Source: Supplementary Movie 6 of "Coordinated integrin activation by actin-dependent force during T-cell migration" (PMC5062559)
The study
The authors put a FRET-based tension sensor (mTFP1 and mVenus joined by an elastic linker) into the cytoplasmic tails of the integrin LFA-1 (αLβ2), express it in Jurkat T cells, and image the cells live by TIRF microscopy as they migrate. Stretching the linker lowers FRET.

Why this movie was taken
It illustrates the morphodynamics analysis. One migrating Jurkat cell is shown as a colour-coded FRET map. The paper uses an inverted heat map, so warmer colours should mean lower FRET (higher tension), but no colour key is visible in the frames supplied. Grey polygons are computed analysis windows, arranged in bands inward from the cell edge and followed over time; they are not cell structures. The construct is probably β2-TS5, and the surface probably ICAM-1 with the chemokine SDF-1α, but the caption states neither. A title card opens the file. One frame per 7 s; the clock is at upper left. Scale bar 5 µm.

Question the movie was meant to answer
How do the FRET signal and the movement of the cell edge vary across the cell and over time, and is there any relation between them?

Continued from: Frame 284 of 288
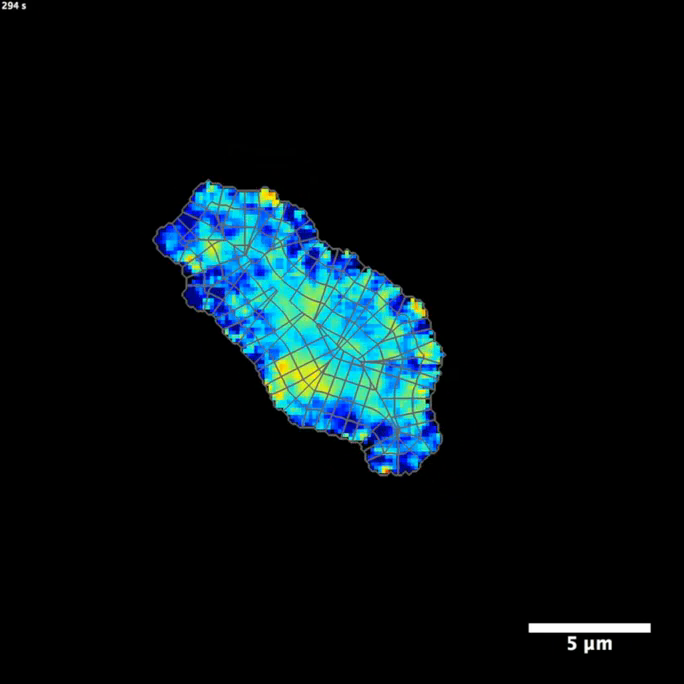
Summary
A T cell crawls when actin pushes its membrane outward while LFA-1 grips the surface and resists rearward pull; contraction and release then free the rear. Force on the sensor in LFA-1's tail should lower FRET.

This cell repeatedly changed direction. The broad end lost contact in the first 7 s, pushed out again by 42 s over less than half the lost ground, and led until 84 s, while the opposite tail lost about 6 µm of contact between 56 and 70 s. After a stall, the former rear extended a lobe of about 5 µm, and contact area grew by half, reversing polarity by 126 s. Its protrusions merged into a broad front by 168 s, and the flank extended about 5 µm more by 210 s. That lobe then narrowed and lost about 6 µm between 245 and 252 s. The opposite end advanced briefly, then both ends shrank by 294 s. Remaining contacts probably kept both ends able to restart. If warmer means lower FRET, moderately low FRET persisted through the cell middle.

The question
Partly. FRET varies across the cell: the middle was lower than the margin in all 43 maps, while the margin mixes high-FRET stretches with small, changing low spots (42, 168 and 294 s). Edge motion varies more, alternating between ends and one flank. The relation is inconsistent. About half the patches about to withdraw by 1 µm or more were lower in FRET than the rest of the rim, and about half of those about to advance; newly gained ground was lower slightly more often, in 20 of 29 cases. Low FRET lay along the flank about to advance at 168 s, but the front about to gain 3 µm at 42 s was mostly high-FRET. The motion arrows tint withdrawing edges, so low FRET there is partly apparent. A consistent lag or weak correlation would need the window time series from many cells. Without a colour key, or a matched control cell that cannot be loaded, FRET differences cannot be securely equated with force.

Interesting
First, the cell switches ends but finishes only about 3.5 µm from its 42 s position, after its centre had travelled about 25 µm in all. Its ends may compete for actin assembly, with neither dominating. The reversals are clear; the cause is a guess. Imaging actin and Rac activity, with and without a chemokine gradient, would test it.

Second, the low-FRET middle survives each reversal. LFA-1 there may be continually reloaded by actomyosin, but the study's example cells with sensors in a mutated β2 tail or in the αL tail also tend to show lower FRET in the middle. Tail conformation, crowding or noisier thin margins may therefore explain much of it. The intact β2 sensors look patchier than those controls, so local patches may be a better guide to load than the centre-to-edge contrast, although noise in smaller cells could contribute. I am confident of the persistence, unsure of the cause. Myosin inhibition and matched actin-uncoupled cells would help.

Third, tails lose several micrometres of contact within 7 s, sometimes with low FRET beforehand. Loaded attachments may fail together, or membrane may peel from the surface. The loss is clear, its link to load tentative. Faster TIRF with interference reflection imaging would test it, as would calpain inhibition, which keeps T-cell trailing edges attached in other work (PMC2994845).

